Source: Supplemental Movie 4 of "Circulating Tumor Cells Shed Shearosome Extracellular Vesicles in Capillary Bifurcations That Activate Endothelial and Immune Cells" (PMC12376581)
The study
The authors build microfluidic channels that mimic human capillary bifurcations, drive tumor cells through them at physiological pressures, and film how the cells behave during transit. They use patient circulating tumor cells (CTCs), CTC-derived explant cells, cancer cell lines and some non-tumor cells.

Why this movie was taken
It is the example with a primary CTC, isolated from the blood of a small cell lung carcinoma patient by negative selection; no drug treatment is mentioned. The device is bifurcation variant UNA_5/9 (U unequal, N narrow, A asymmetric); constricted devices are 7 µm high. Flow is driven by a hydrostatic pressure of 10–30 cm H2O. Green is CMFDA cell tracker (cytoplasm); blue is Hoechst-33342 (nuclei). Single fluorescence panel on a black background, with no labels; the channel walls are not marked. The faint small spots in the lower part of the field are not identified by the paper. Frame interval and scale are not given.

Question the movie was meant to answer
What happens to the shape, position and integrity of a patient CTC, in its cytoplasm and nucleus, while it is at a capillary-sized bifurcation?

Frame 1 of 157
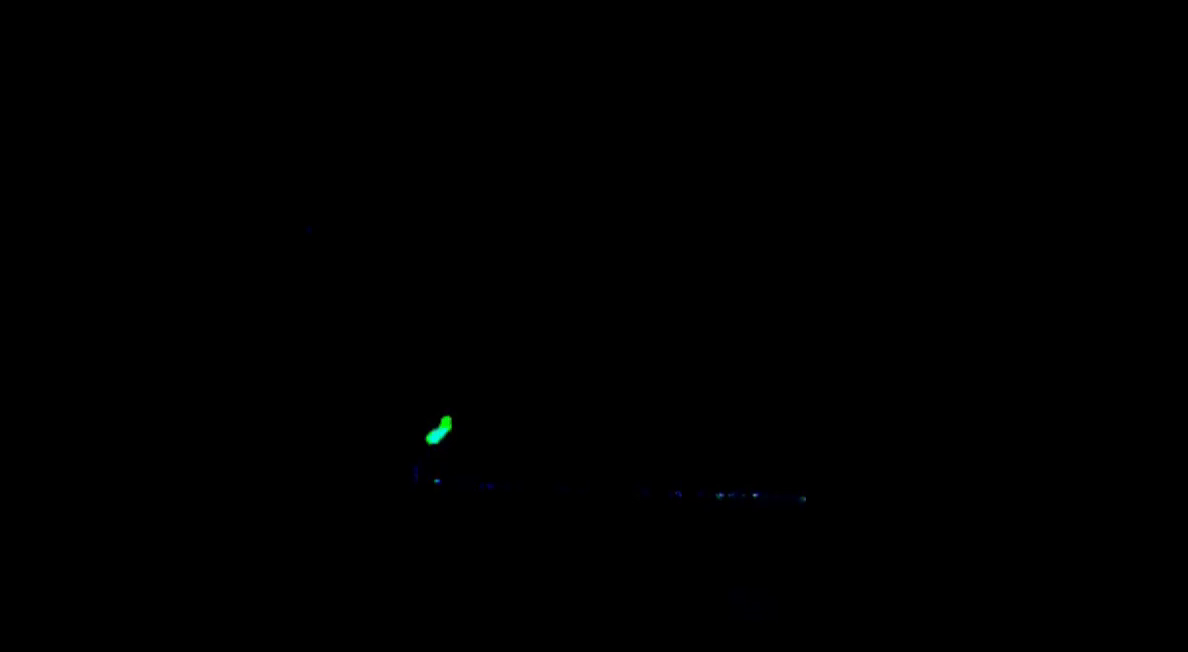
A tumor cell shed into blood must eventually squeeze through capillaries narrower than itself, and at each branch point the pressure can push it into one branch, wedge it across the fork, or pull it apart. Here, a circulating tumor cell from a small cell lung carcinoma patient faces an artificial version of that choice: a 7 µm-high fork with unequal daughter branches set at a narrow angle, one running straight on and one turning off, as asymmetric forks are described in later work from this group (PMC13197843). In other cells, cortical actomyosin and membrane reserve set how readily the cytoplasm deforms, while the stiffer nucleus, held in shape by lamins and chromatin, often limits passage. The experiment asks how both parts cope.

The cell is already strongly deformed, drawn out and bent into two joined lobes instead of the sphere expected in suspension. Faint spots and a faint streak line up as a corner with the same two limbs that other tumor cells fill in this kind of device, so they probably outline the fork. If so, the CTC is not draped over the fork but lies wholly in the angled branch, about one cell length beyond the corner. Its nucleus, marked by Hoechst, fills the larger lobe nearer the corner and is itself elongated; the smaller lobe, farther along, holds CMFDA-labelled cytoplasm with no obvious nuclear signal. Cytoplasm has therefore probably gone ahead of the nucleus, but one frame cannot give flow direction. The cell retains bright CMFDA, and the lobes are continuous, which argues for a largely intact membrane and against a completed split.

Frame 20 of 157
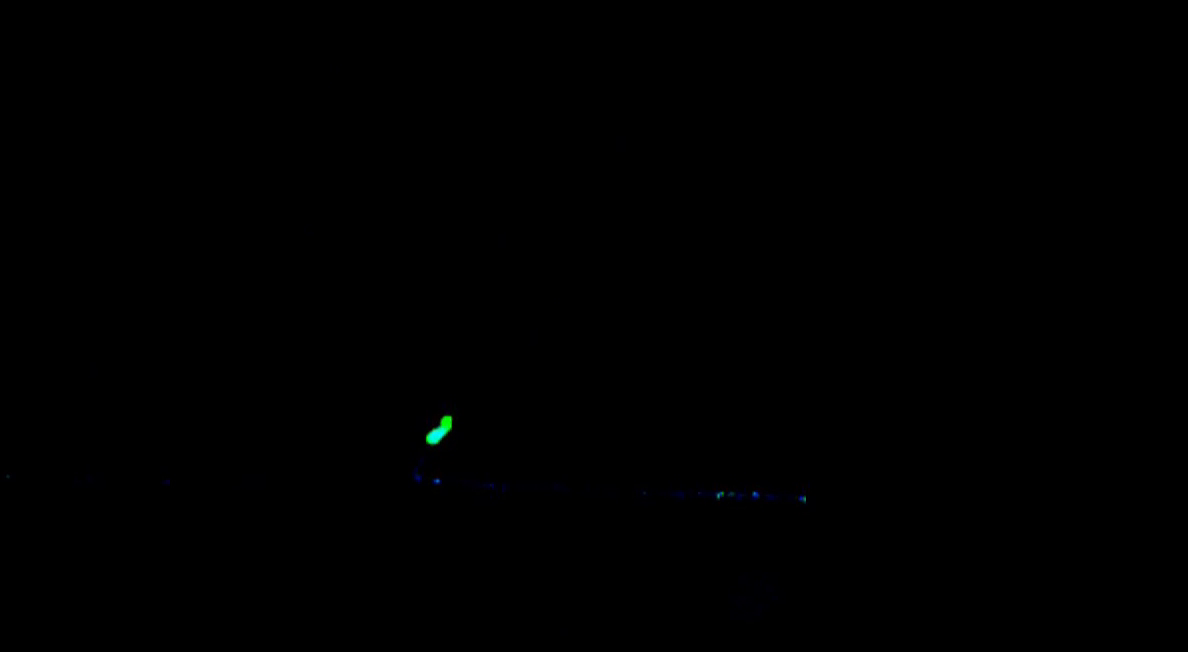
The tumor cell is stalled: across these frames it neither advances nor retreats, and both lobes keep their shape and bend. The bent form is therefore a held posture, not a snapshot of a cell sweeping past. If the driving pressure is still acting on it, wall contact and the cell's own resistance to further deformation must be balancing that push.

The nucleus stays elongated in the larger lobe, its tapered end still at the bend, and no Hoechst signal enters the smaller cytoplasmic lobe. That fits a nucleus acting as the plug, as in other confined cells, but friction along the cortex or a weak pressure difference between the branches could hold the cell equally well. CMFDA remains bright in both lobes, with no thinning where they join, so there is no sign of leakage or of the cell being pulled apart. Without a frame interval, the length of the stall is unknown.

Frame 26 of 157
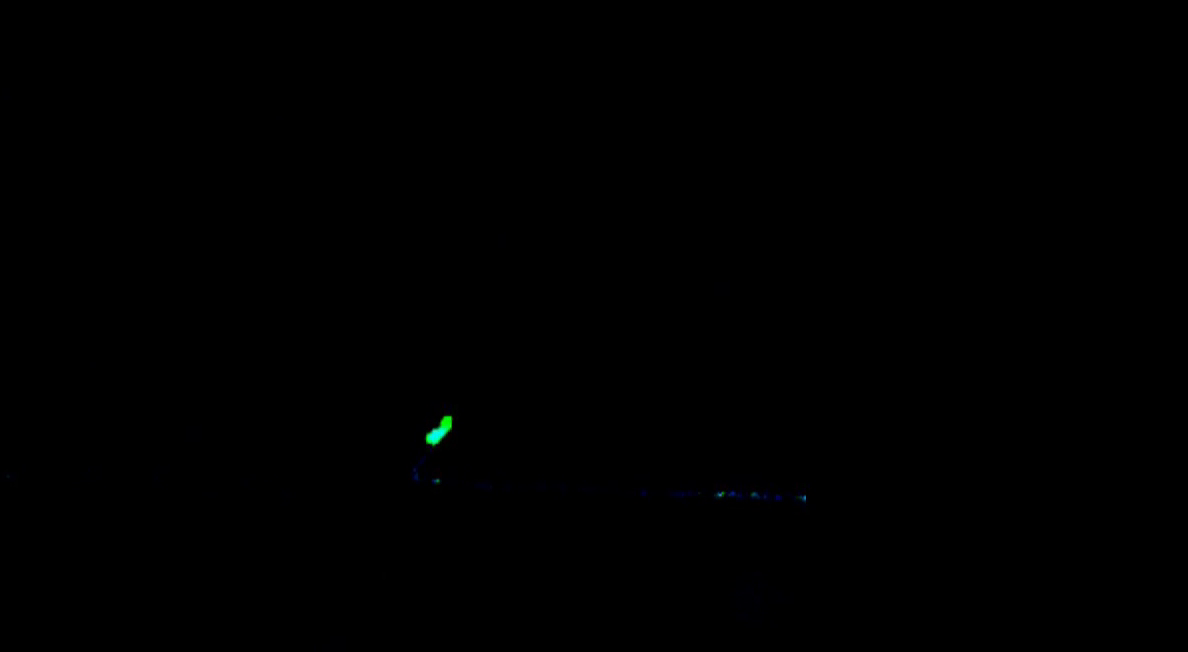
The tumor cell remains lodged, keeping its position and two-lobed bend. The picture has renewed several times since the start, each new image held for about six frames, and the cell is the same in each, so the stall is real and not one frozen image. At the latest renewal the nucleus-bearing lobe looks a little less smooth and its CMFDA-only outer margin slightly wider, but the nucleus has not moved: its centre and length stay within the flicker seen at every renewal. Pressure has therefore not visibly pushed or squeezed the nucleus toward the bend.

The smaller lobe still has no clear nuclear signal, and bright CMFDA spans both lobes without loss, so neither nuclear passage nor rupture is evident. A cell that keeps this strained shape without creeping is probably held in balance between pressure, its own stiffness and wall contact.

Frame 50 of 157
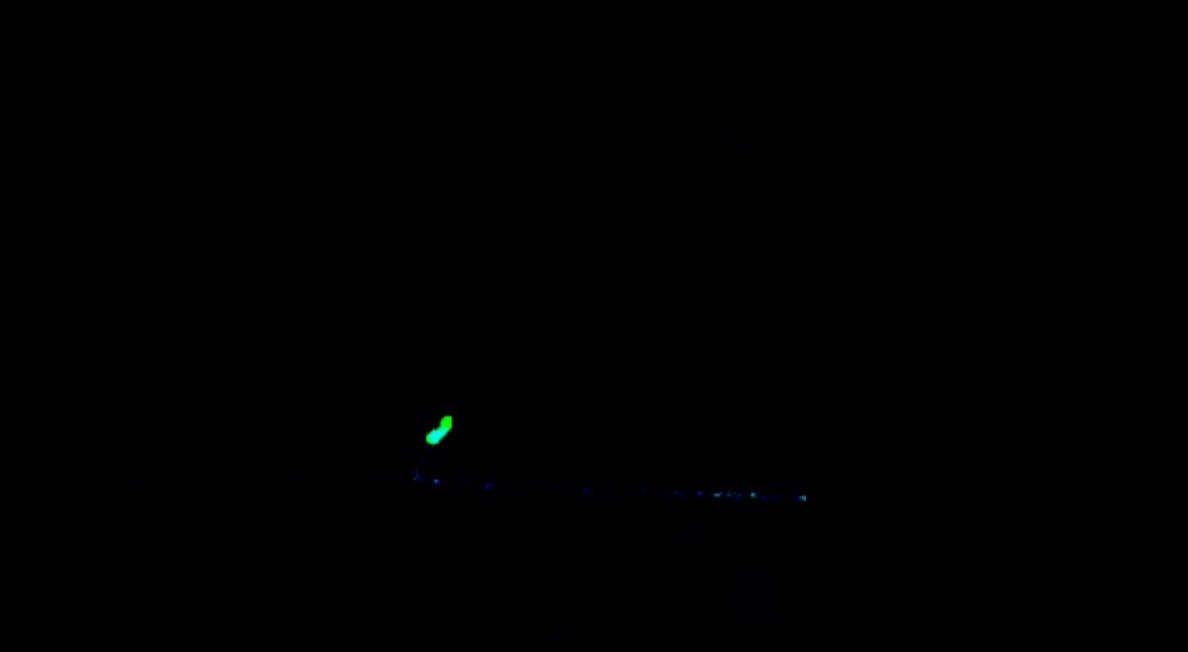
The tumor cell is holding its place, with no net advance, retreat or lengthening of either lobe beyond about one image element. Every new image shows the same posture, so this is a sustained stall. Confined cells under steady load often creep as their cortex yields; no clear creep is visible here. The cell may have reached a balance between pressure and its own stiffness plus wall friction, or it may feel little load because fluid bypasses it through the other branch. The brightest faint spots beyond the corner flicker but are not swept along, so they are probably material stuck in the device and give no independent sign of flow.

The nucleus stays in the larger lobe, and the CMFDA-only margin at its outer end narrows and widens without a trend, so the nucleus is neither advancing nor being visibly compressed. CMFDA still bridges both lobes, with no sign of splitting or dye loss.

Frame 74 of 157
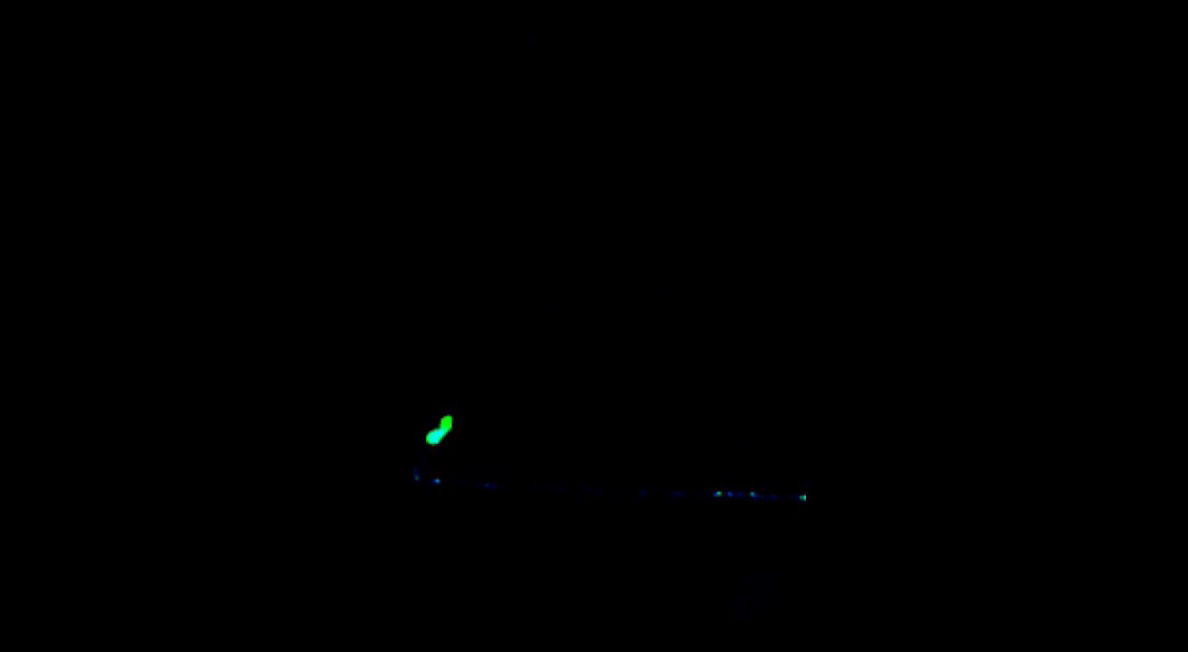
The tumor cell is still stalled in the same bent, two-lobed shape, with no lasting change in its cytoplasm or nucleus. The nucleus stays elongated in the larger lobe, tapering into the bend, and the smaller lobe remains CMFDA-only. The outline of the nuclear lobe looks smoother partway through, but this is no larger than the flicker between images. The cell therefore shows no clear creep, as expected if its cortex and nucleus have reached a balance with the load, or if the load is small.

The faint spots beyond the corner still keep their places, so nothing else in the field shows whether fluid is pushing on the cell. Bright CMFDA continuous across the bend, with no decline since the start, still argues against rupture or splitting.

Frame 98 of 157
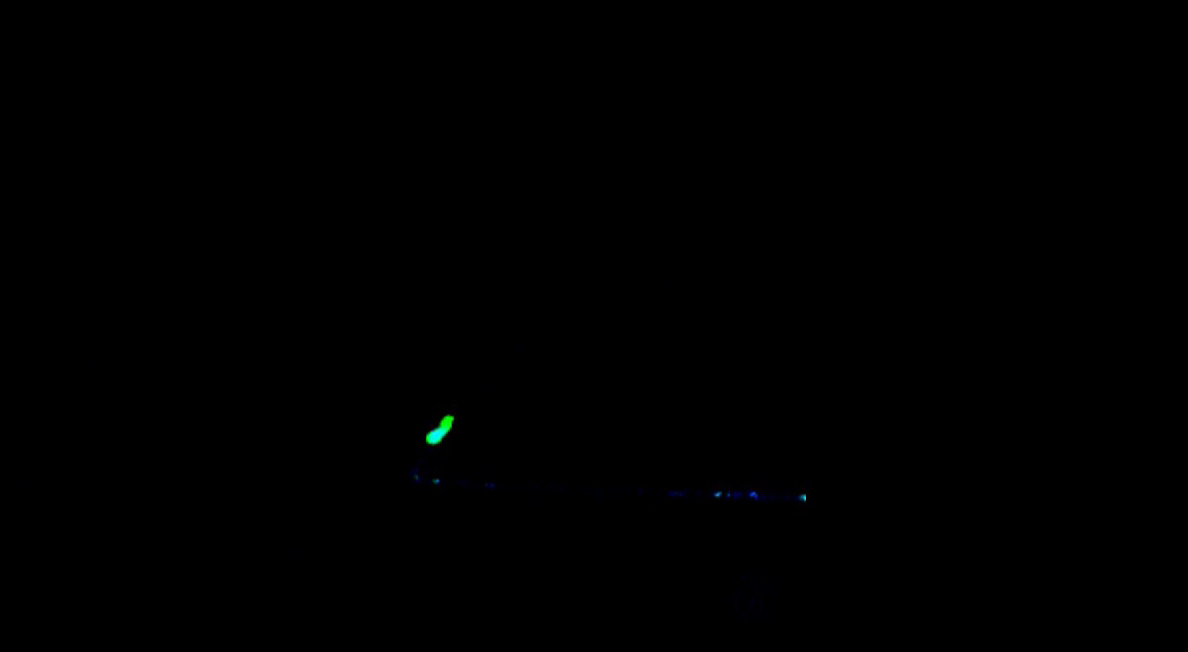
The tumor cell is still lodged, but its smaller, nucleus-free lobe is starting to yield. The end of that lobe creeps outward: from the first new image of this interval a small point grows at its outer corner, and it is a little longer in each later image. The advance is only one or two image elements, but it goes one way and outlasts the flicker, so the cell is no longer in balance. The lobe behind the tip keeps almost its full width, so this is extension at the end and not yet a neck. Soft cytoplasm probably creeps before the nucleus does, as the cortex slowly rearranges under load and the lobe molds to the passage ahead. An active protrusion could look the same; a focus change is less likely, because the rest of the outline stays the same.

The nucleus does not follow: Hoechst stays in the larger lobe, tapering into the bend, and that lobe's outer end holds its position. The cell has therefore not advanced as a whole. CMFDA remains bright and continuous across the bend, so this looks like reshaping rather than leakage or splitting.

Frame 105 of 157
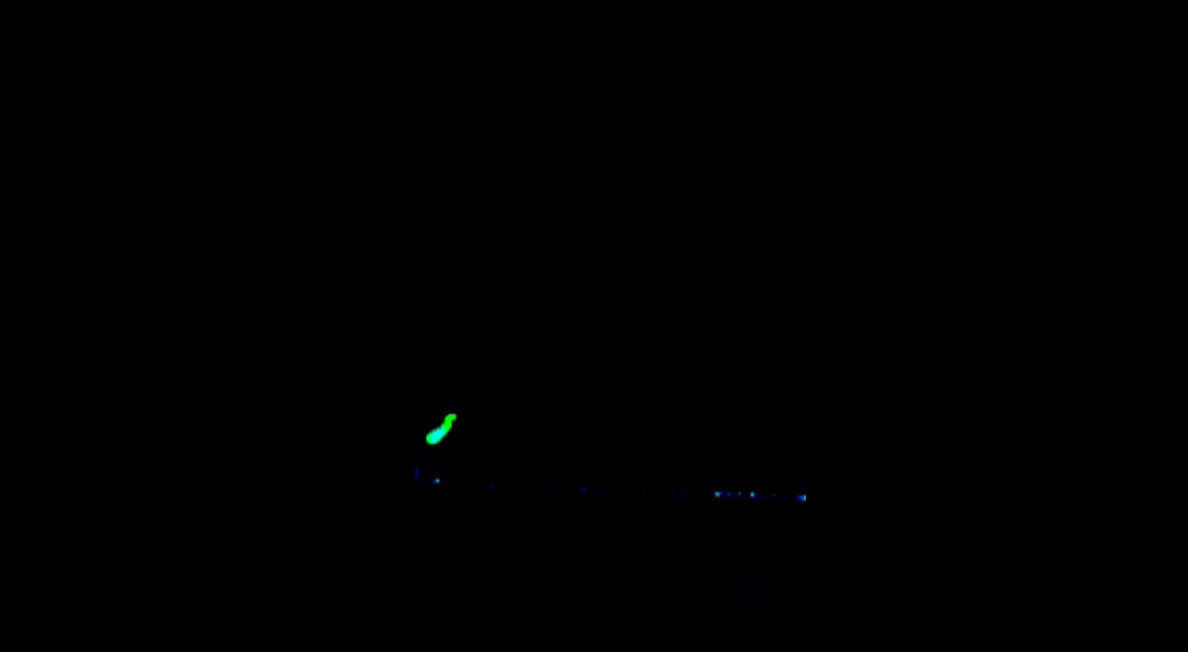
The tumor cell's nucleus-free lobe is now clearly yielding: the slow creep of its tip has speeded up. CMFDA-labelled cytoplasm has thinned into a neck about a quarter narrower than the lobe was, and its tip reaches farther out and hooks sideways. The cell's projected area and total CMFDA have not changed, so cytoplasm is being moved from the lobe into the tip, not lost. The far end of the nuclear lobe has not moved, so the cell is being stretched rather than carried forward. Flow is probably drawing soft cytoplasm farther along the branch as the cortex gives way; active cortical contraction around the neck could also contribute.

The nucleus stays behind: Hoechst still fills the larger lobe, with no clear signal in the neck or tip. This strengthens the idea that the stiffer nucleus holds the cell back, though wall adhesion could do the same. A thinning neck is where a fragment could pinch off, but CMFDA remains continuous through it, so the cell is still intact.

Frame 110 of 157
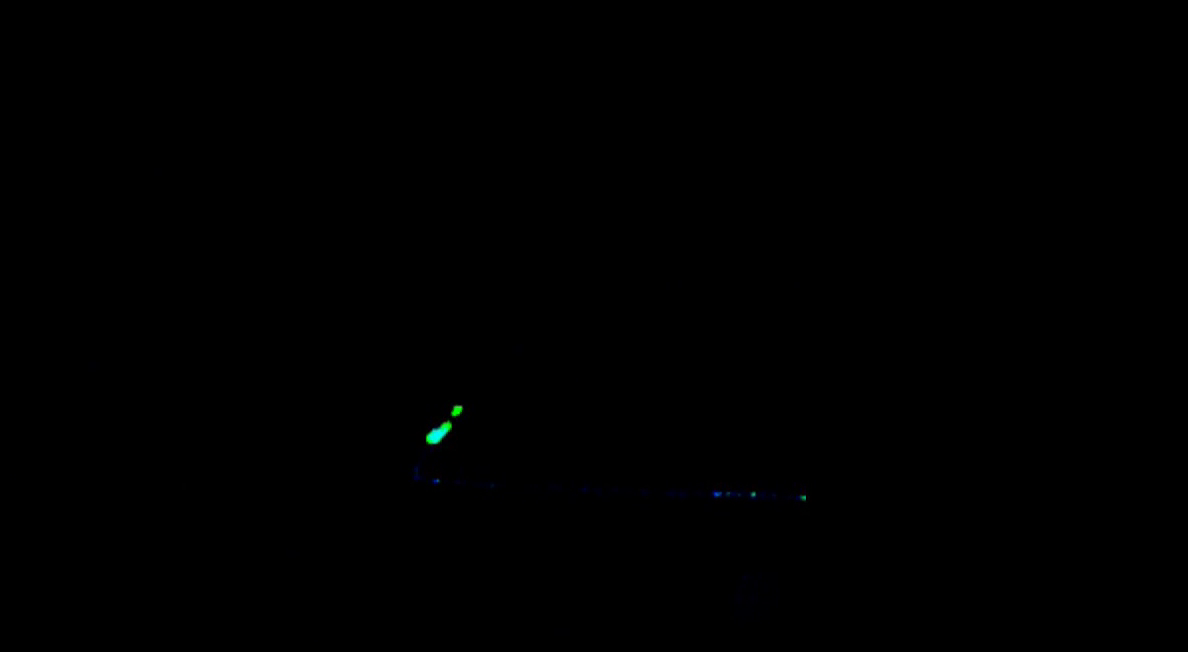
The tumor cell appears to have broken in two: its neck has given way, leaving a dark gap between an anucleate piece and the nucleus-bearing body. The neck went from continuous to parted between one image and the next, which is fast compared with the long stall before it. The piece sits slightly farther out than the old tip, while the far end of the body has not moved, so the neck was stretched between a held body and a pulled tip. Flow drag on cytoplasm already drawn along the branch probably thinned the neck until its membrane closed off on both sides; actomyosin constriction could have helped. A membrane tether too thin to carry visible CMFDA could still link them.

The nucleus stays whole in the body, which keeps a short cytoplasmic stump, and the fragment shows no clear Hoechst. The fragment carries about a fifth of the CMFDA, and the two pieces together hold as much as the cell did before. That favours pinching and resealing over an open tear, since a lasting hole should let unbound dye and small labelled proteins escape, though leakage may need longer to show. The cell has shed cytoplasm, not visibly lysed.

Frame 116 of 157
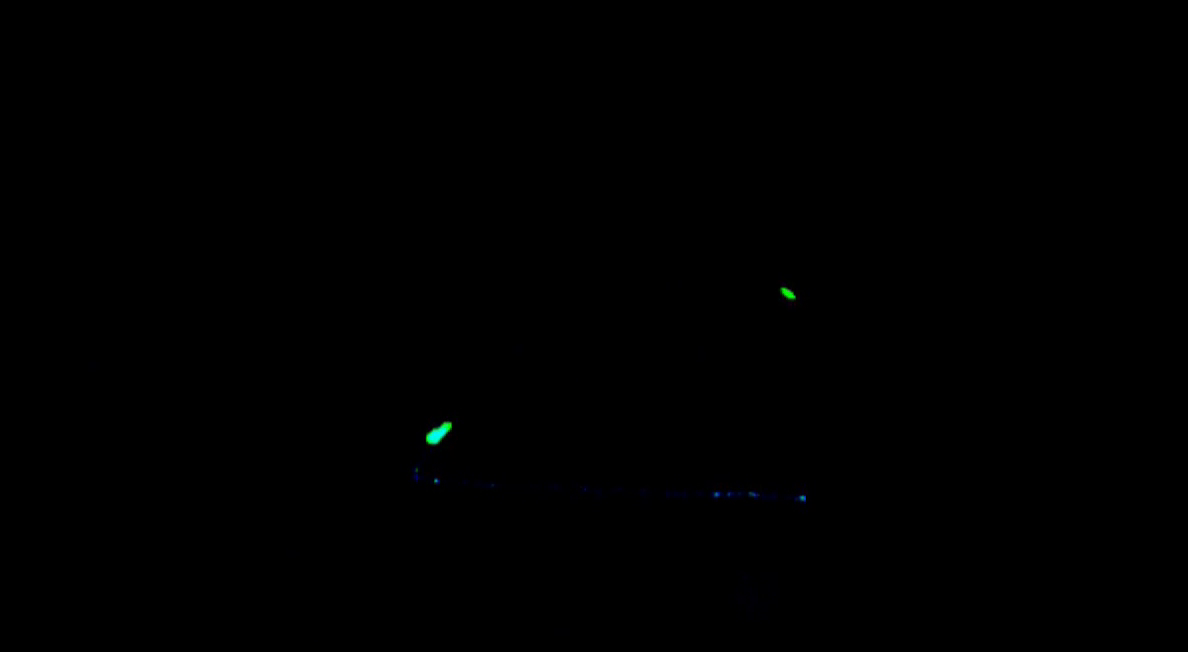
The tumor cell has lost its cytoplasmic fragment for good: the place just beyond the neck is empty, and a similar-sized piece, bright with CMFDA and without visible Hoechst, now lies about ten cell lengths away. It is almost certainly the same fragment, carried off after the long stall. This makes the thin tether I allowed for very unlikely, and gives the first clear sign of flow past the body. Small and without a nucleus, the fragment probably meets little resistance. Its elongated form suggests that a narrow channel or shear is still shaping it, although movement during the exposure could also draw it out.

The nucleus-bearing body stays lodged, its Hoechst-filled part unmoved and a short cytoplasmic stump still pointing along the branch. Losing volume has therefore not freed it, which fits a nucleus too stiff to pass, though wall adhesion could also hold it. If fragment and body shared one branch, as I infer, fluid must be slipping past the body, so it is probably stuck without sealing the channel, and the push on it may be weaker than the full driving pressure. CMFDA remains bright in both pieces, with no sign of draining at the break, supporting membrane resealing over lysis.

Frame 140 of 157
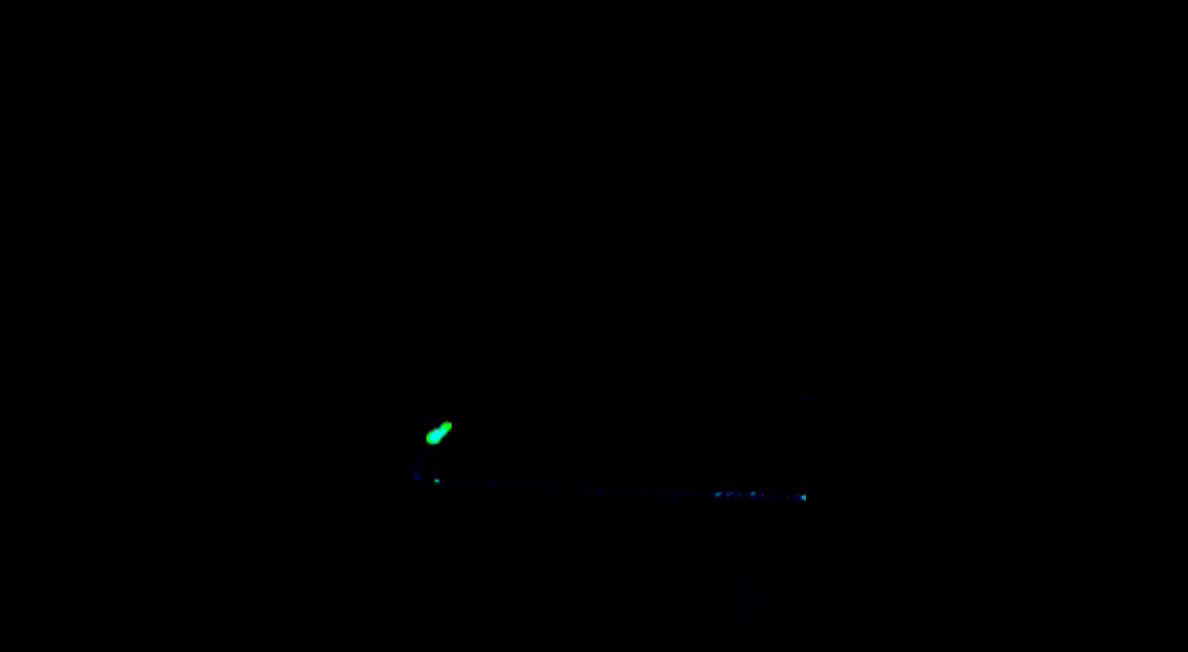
The fragment has left the field, gone by the first new image of this interval, while the nucleus-bearing body is still lodged where the neck broke. The contrast fits a small anucleate piece that flow carries easily and a larger remnant still held, with the nucleus as the likely obstacle. The body has not moved or lengthened. Since flow had just carried the fragment away, a complete loss of driving pressure is a less likely reason for the hold, though wall adhesion remains possible.

The CMFDA-only stump still points along the branch, with the length and width it had just after the break. Its slight waist was there from the start and has not deepened, so neither rounding up of the resealed end nor renewed drawing-out of cytoplasm can be seen. Hoechst remains confined to the body, and CMFDA stays level after the break. Sustained dye retention strengthens the case that the membrane resealed, although it does not prove long-term survival.

